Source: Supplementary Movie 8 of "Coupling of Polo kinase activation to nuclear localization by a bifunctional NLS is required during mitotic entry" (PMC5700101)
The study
The authors examine how the activity and the location of Polo, a mitotic kinase, are controlled as cells enter mitosis, using cultured Drosophila cells, embryos, flies and biochemistry. One protein they study with Polo is Cdc25 (String), a phosphatase that activates the mitotic kinase Cdk1.

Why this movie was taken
To follow both proteins in the same living cell. Cultured Drosophila D-Mel2 cells express GFP-Cdc25 (green) and wild-type Polo fused to RFP (Polo WT-RFP, red); no drug treatment is stated. Three panels show the same field: left GFP-Cdc25, middle Polo WT-RFP, right merge. Several cells are in view. Spinning-disk confocal, one image every 3 min, 14 frames; the printed clock runs from -27 to 12 min, with time 0 set at nuclear envelope breakdown. There is no separate marker for the nuclear envelope or DNA. Scale bar 5 µm.

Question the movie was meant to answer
Where in the cell are Cdc25 and Polo before and after nuclear envelope breakdown, and how do any changes in the two compare in time?

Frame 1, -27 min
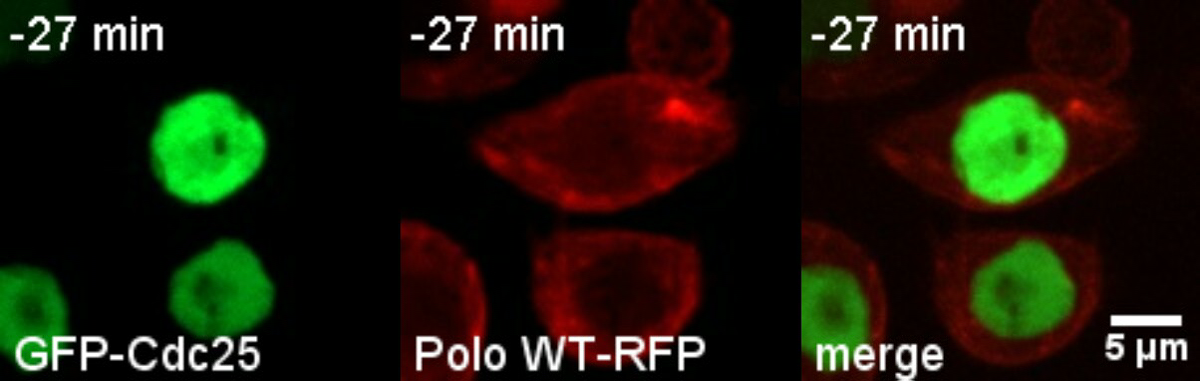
These Drosophila cells hold a mitotic kinase and one of its candidate partners in separate compartments, each still interphase-like. Entry into mitosis depends on Cdk1-cyclin B, which inhibitory phosphorylation by Wee1 and Myt1 holds back until Cdc25 (String) removes those phosphates. In other systems, Polo-family kinases help by activating Cdc25 and inhibiting its opponents, and active Cdk1 feeds back on both, making the switch abrupt. Such a loop requires the proteins to meet, so the movie asks whether Polo reaches Cdc25's compartment before or only after the nuclear envelope breaks down.

At -27 min, GFP-Cdc25 is almost wholly nuclear in every expressing cell, filling the nucleoplasm but thinner in an internal pocket that is probably the nucleolus. Its sharp edge against a dark cytoplasm suggests an intact envelope and stands in for the missing envelope marker. Polo is mainly cytoplasmic, enriched along the cell periphery and weaker over the nuclei, most clearly in the lower cell. The upper, elongated cell also has a bright Polo patch beside the nucleus, possibly a centrosome, though membrane-rich cytoplasm could look similar. That cell's nucleus carries the most Cdc25, which may reflect G2 accumulation or simply variable transgene expression. It has not visibly rounded up.

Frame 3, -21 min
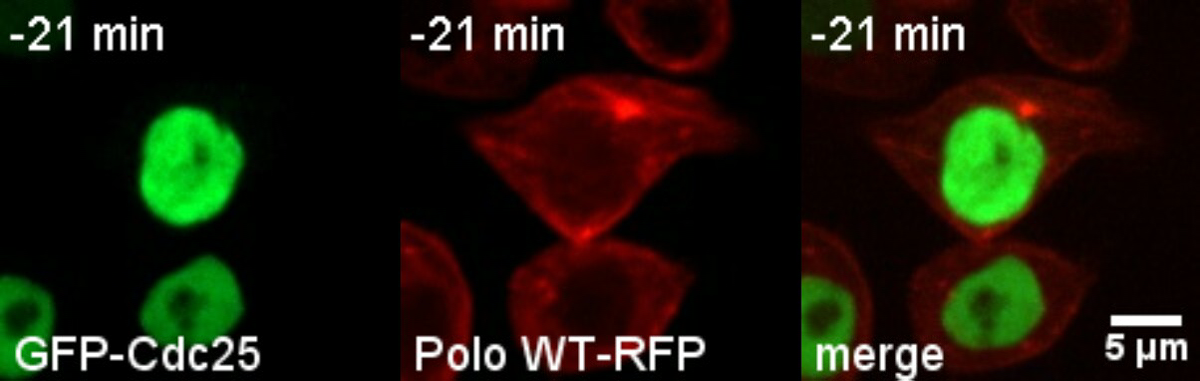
Cdc25 and Polo are still kept apart, so any nuclear phase of Polo has not begun about 20 min before envelope breakdown. In the upper cell GFP-Cdc25 stays confined to the nucleus with a sharp edge, while Polo outlines that nucleus as a region darker than the surrounding cytoplasm, clearer now than at -27 min, though a change in focal plane could add to this.

The bright Polo patch has moved from the cytoplasm to the nuclear surface, beside a small notch in the Cdc25 outline, and faint Polo streaks run from it through the cytoplasm. This strengthens the centrosome reading: the streaks are probably microtubules, to which Map205 is known to tether Polo in interphase Drosophila cells. Without a centrosome marker, it remains an inference.

The upper cell has extended a pointed corner toward its lower neighbour, so it is still spread and not yet rounding for mitosis.

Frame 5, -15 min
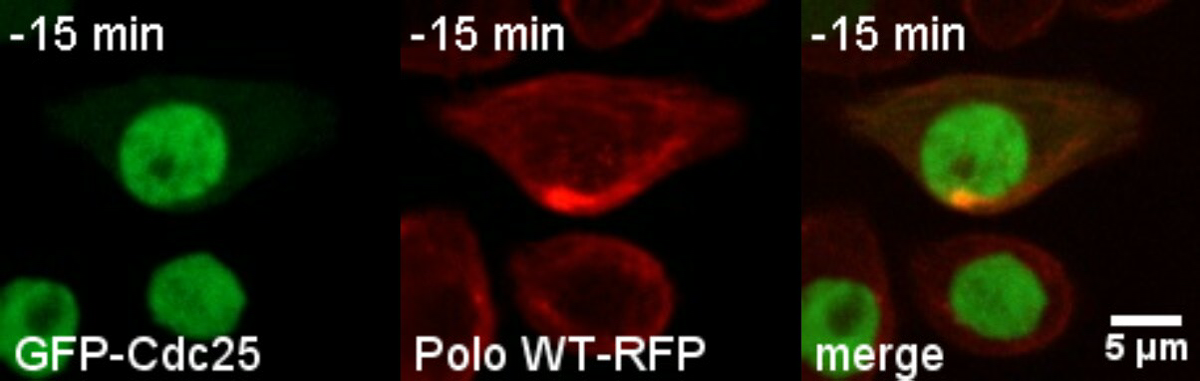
The upper cell has begun its exchange of the two proteins, well before envelope breakdown. GFP-Cdc25 was still almost wholly nuclear at -18 min, but by -15 min it loses roughly 30% of its nuclear signal and faintly fills the cytoplasm. Neighbouring nuclei keep their signal and stay surrounded by dark cytoplasm, so bleaching is an unlikely cause. The nucleus keeps a sharp edge and a strong Cdc25 excess, which fits altered import or export, or a slight leak, better than open mixing.

Polo is still largely excluded: its diffuse nuclear signal is about three quarters of the cytoplasmic level, only slightly above the two thirds at -21 min. What is new is a set of small puncta inside the nuclear outline that may be centromeres. Polo is probably starting to enter, perhaps as it is released from microtubule tethering and imported, though Polo above or below the nucleus could contribute.

The nucleus has rounded and the corner toward the neighbour has withdrawn. The earlier Polo patch has dispersed while another, which first gathered in that corner, brightened on the opposite nuclear side, so my single-centrosome reading was too firm: this could be a second centrosome or Polo-rich cytoplasm.

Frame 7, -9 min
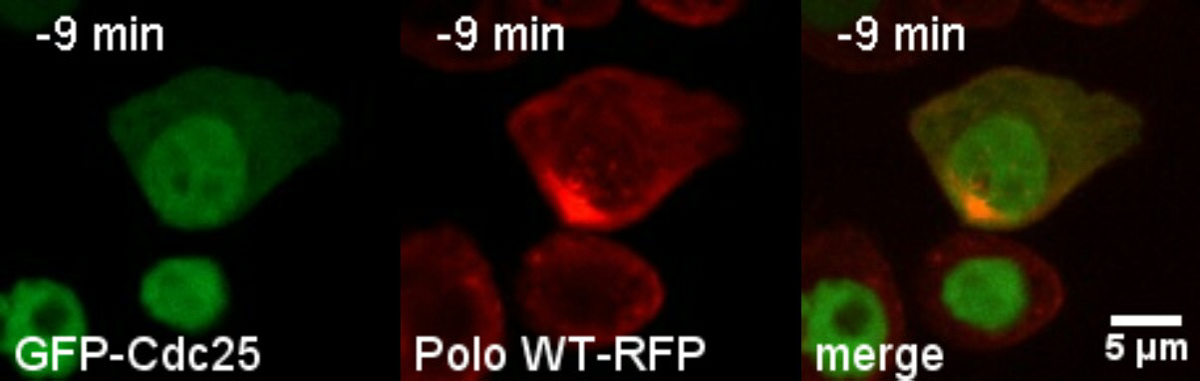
The upper cell is releasing Cdc25 from its nucleus steadily, still about 9 min before envelope breakdown. Nuclear Cdc25 falls at -12 min and again by -9 min as the cytoplasm fills, so its excess over the cytoplasm drops from about sixfold at -15 min to about twofold, while neighbouring nuclei stay bright against dark cytoplasm. The nucleus keeps its outline, so the envelope is probably still a barrier, with export outpacing import or permeability rising. The move could bring Cdc25 to cytoplasmic Cdk1-cyclin B, though activity is not reported here.

Polo is changing in the opposite direction over the same minutes: its diffuse nuclear signal climbs from about 75% to nearly 90% of the cytoplasmic level, and puncta within the nuclear outline become clearer, some at or beside the Cdc25-poor pocket. Centromeres cluster around nucleoli in Drosophila cells (PMC3448598), so these are plausibly centromeres, but a nuclear fold holding Polo-rich cytoplasm is possible. In a companion cell with a lamin marker, similar Polo puncta lie inside a lamina that is still closed.

The intense Polo mass dims slightly at -12 min, then is again strong against the nuclear surface, where short projections reach inward, perhaps from a maturing centrosome. The cell has shortened from about 19 to 15 µm, consistent with early mitotic rounding.

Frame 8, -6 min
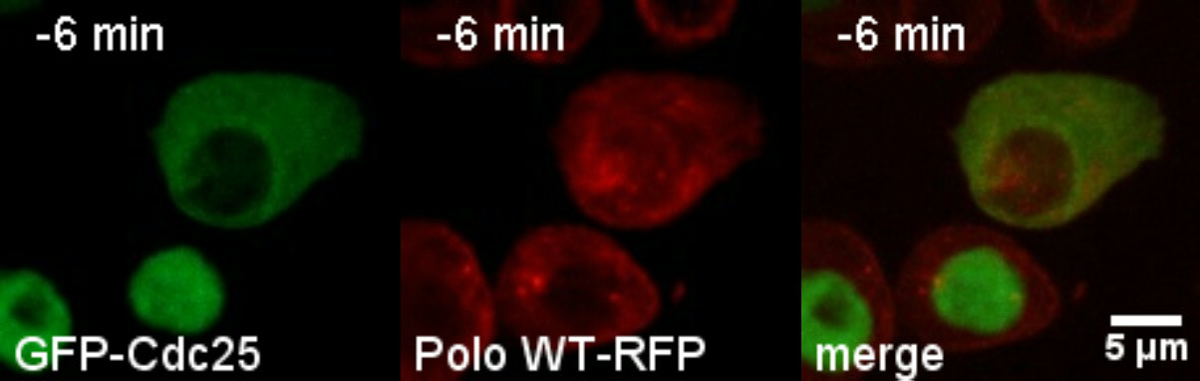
The upper cell has reversed its Cdc25 gradient while the nucleus still excludes it: between -9 and -6 min the nucleoplasm went from twice the cytoplasmic level to about a third of it, with a sharp edge. A passive leak would only even out the two sides, so my earlier rising-permeability option cannot explain this alone. Net export with import blocked, probably helped by cytoplasmic retention, fits better, and the envelope remains a barrier; in a companion cell with a lamin marker the same reversal happens inside a closed lamina. Neighbouring nuclei keep their Cdc25, so the switch is specific to this cell.

Diffuse Polo within the nuclear outline now matches the cytoplasmic level, with puncta that may be centromeres. Out-of-focus cytoplasm cannot account for most of it, because such cytoplasm would bring Cdc25 with it and this area is Cdc25-poor, so Polo has very probably entered a still closed nucleus. The intense Polo mass at the cell edge has dispersed, and a weaker patch overlaps the nuclear outline beside a small Cdc25-containing indentation. That patch may be a centrosome pressed into an envelope fold, as in the lamin-marked cell, rather than nuclear Polo. The cell continues to round.

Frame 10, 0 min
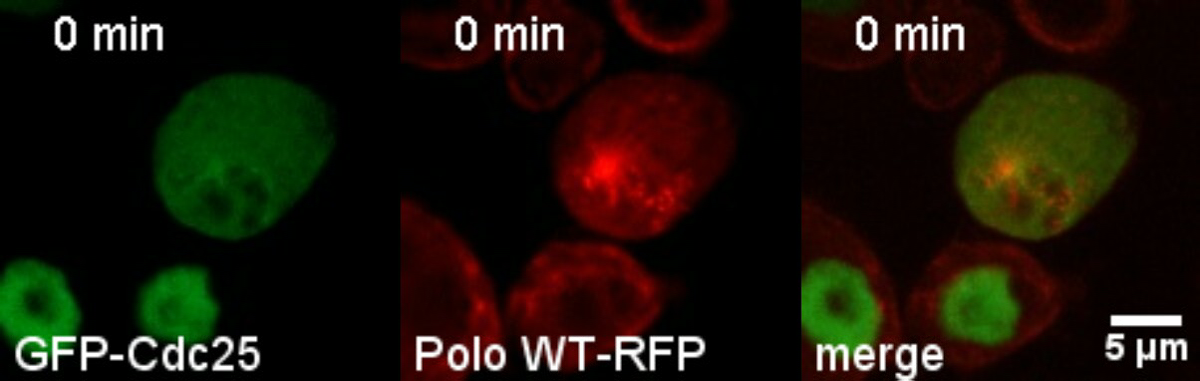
The upper cell's nuclear barrier has failed. At -3 min its nucleus still sharply excludes Cdc25, yet diffuse Polo inside it has risen to 10-20% above the cytoplasmic level, so Polo accumulates in the closed nucleus just before it opens; overlying cytoplasm could not produce an excess. By 0 min Cdc25 has entered most of that area, leaving only small irregular dark pockets, probably condensed chromosomes or envelope-bounded remnants. This re-entry, within one 3-min interval, looks like mixing through an opened envelope, and confirms that Cdc25's earlier exit preceded breakdown. Neighbouring nuclei keep their Cdc25.

Polo changes from mostly diffuse with faint puncta at -3 min to strongly concentrated on structures. One intense focus with radiating streaks is probably a centrosome and its microtubules, and bright puncta beside the dark pockets are probably kinetochores. Polo-box docking on sites primed by mitotic kinases, known from other work, could explain this. Cytoplasmic Polo dims only slightly, and Cdc25 dims with it, so that dimming is not evidence of recruitment. Cdc25 is itself modestly brighter around the Polo focus than elsewhere in the cytoplasm. The focus lies near the earlier Polo patch, so that patch may have been a centrosome pressed against the envelope.

The cell is now nearly round.

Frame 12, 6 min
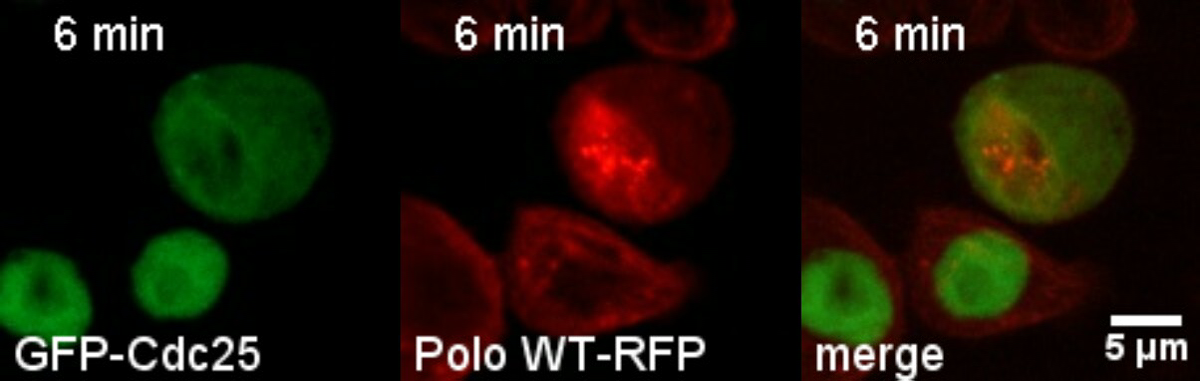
The upper cell is now assembling its spindle and probably gathering its chromosomes, as expected in prometaphase. Polo puncta scattered at 0 min are drawn into a short, irregular band by 6 min, lying across a broader Polo-rich zone that extends toward the cell edge. Kinetochores being captured and congressing on spindle microtubules would produce this, though without DNA or tubulin markers it remains an inference. The intense Polo focus spreads into a broad cap at 3 min, then becomes a dimmer taper at 6 min, probably a spindle pole tilting or leaving focus; a second pole is not clear.

Cdc25 fills the cell but is not quite uniform. At 3 min it is about 1.5 times brighter in and around the Polo-rich cap than in the far cytoplasm; by 6 min that excess is weaker and lies mainly around the pole and along the borders of the spindle region, and the Polo puncta themselves are Cdc25-poor. The borders may be membranes: in Drosophila S2 cells, discontinuous endoplasmic reticulum encases the spindle (PMC6003134). Dark Cdc25 pockets narrow beside the puncta, favouring condensed chromosomes over nuclear remnants. The two proteins now share a common cell space but concentrate differently: Polo docks on mitotic structures, while Cdc25 stays mostly diffuse. Neighbouring cells retain nuclear Cdc25.

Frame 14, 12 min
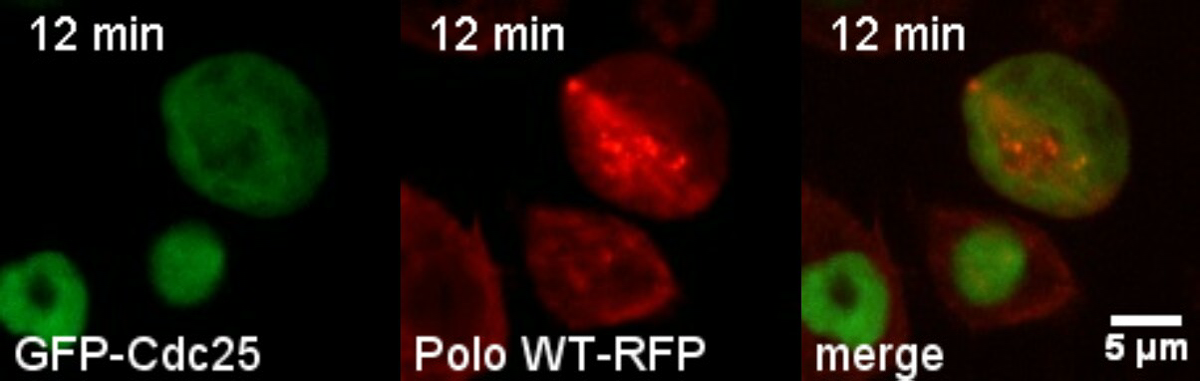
The upper cell has extended its spindle across the cell but has not separated its chromosomes, so it probably remains in prometaphase 12 min after envelope breakdown. By 9 min the Polo-rich zone spans the cell, and by 12 min its tapered end leads to a compact focus at a slight bulge of the cortex. This is probably a centrosome, its pole pushed outward or coming into focus; the opposite end shows only a diffuse Polo patch, perhaps the second pole. Polo puncta still occupy a loose cluster between them, so the band at 6 min was not steady congression toward a plate. Kinetochores still gaining or correcting attachments would fit, and in other work Polo promotes stable attachments while Aurora B promotes detachment (PMC3265468).

Cdc25 stays mostly diffuse, thinner around the puncta and brighter in strands bordering the spindle, while neighbouring nuclei retain it. Overall, Cdc25 leaves the nucleus before breakdown over the same minutes that Polo rises inside it, from about two thirds of the cytoplasmic level to above it, whereas strong Polo docking appears around breakdown. The sequence does not establish that either protein drives the other's movement.

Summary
In Drosophila cells, Cdc25 activates Cdk1 by removing inhibitory phosphates, and in other systems Polo-family kinases promote this switch. Where each protein sits therefore limits when they can meet. At -27 min the upper cell holds GFP-Cdc25 in its nucleus and Polo mainly in its cytoplasm. By -15 min Cdc25 begins to fill the cytoplasm, Polo puncta appear within the nuclear outline and Polo's nuclear exclusion starts to weaken. Between -9 and -6 min the Cdc25 gradient reverses across a still sharp nuclear boundary, which fits net export with reduced import or cytoplasmic retention, rather than rupture. Diffuse Polo in the nucleus reaches the cytoplasmic level at -6 min and exceeds it at -3 min. Meanwhile the cell shortens and rounds. At 0 min Cdc25 re-enters most of the nuclear area, as expected when the envelope opens, while Polo concentrates on a probable centrosome and kinetochores. By 12 min a Polo-rich zone, probably the spindle, spans the cell with loosely clustered puncta; no chromosome separation is visible. Neighbouring cells keep nuclear Cdc25 throughout, so relocation is not a general imaging effect.

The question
The movie answers most of it. Cdc25 is nuclear at -27 min, entering the cytoplasm by -15, mostly cytoplasmic by -6, and mixed through the cell from 0 min. Polo is cytoplasmic at -27 min; its diffuse nuclear signal rises from about two thirds of the cytoplasmic level at -21 min to three quarters at -15, nearly 90% at -9, equality at -6 and 10-20% above at -3. Because Cdc25 is strongly excluded from the same area at -6 and -3 min, overlying cytoplasm cannot explain most of that Polo, so Polo enters before breakdown. Companion cells with a lamin marker agree: Cdc25 leaves, and Polo enters, while the lamina is closed. From 0 min Polo sits on probable centrosomes and kinetochores. The two relocations overlap between about -15 and -3 min; 3-min sampling of one dividing cell cannot establish which starts first or whether they are linked.

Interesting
First, Cdc25 becomes depleted from an apparently closed nucleus at -6 min while Polo accumulates there, so the two proteins cross the same envelope in opposite directions. Regulated transport or selective binding is likely; confidence is high for the opposite movements, moderate for the mechanism. Blocking Crm1, mutating localization signals, and photobleaching would separate these, with a nuclear-targeted inert fluorescent protein testing envelope integrity.

Second, Cdc25 is about 1.3 to 1.5 times brighter around the Polo-rich pole region at 0 to 3 min than in distant cytoplasm, yet is low at the Polo puncta. It may associate with the forming spindle or its membranes, or this part of the cell may simply be in better focus; confidence is low. Endoplasmic reticulum and centrosome markers, with an inert cytoplasmic fluorescent protein as reference, would test it.

Third, the probable spindle at 12 min has one compact Polo focus near the cortex and only a diffuse patch opposite. The poles may recruit Polo unequally, or one may be out of focus; confidence is low. Imaging centrosome and tubulin markers in full volumes would decide, and would show whether chromosomes align normally. The lower cell's apparent Polo over a Cdc25-filled nucleus at 9 to 12 min is probably a focal shift, because that nucleus abruptly becomes smaller and softer-edged in the same interval.

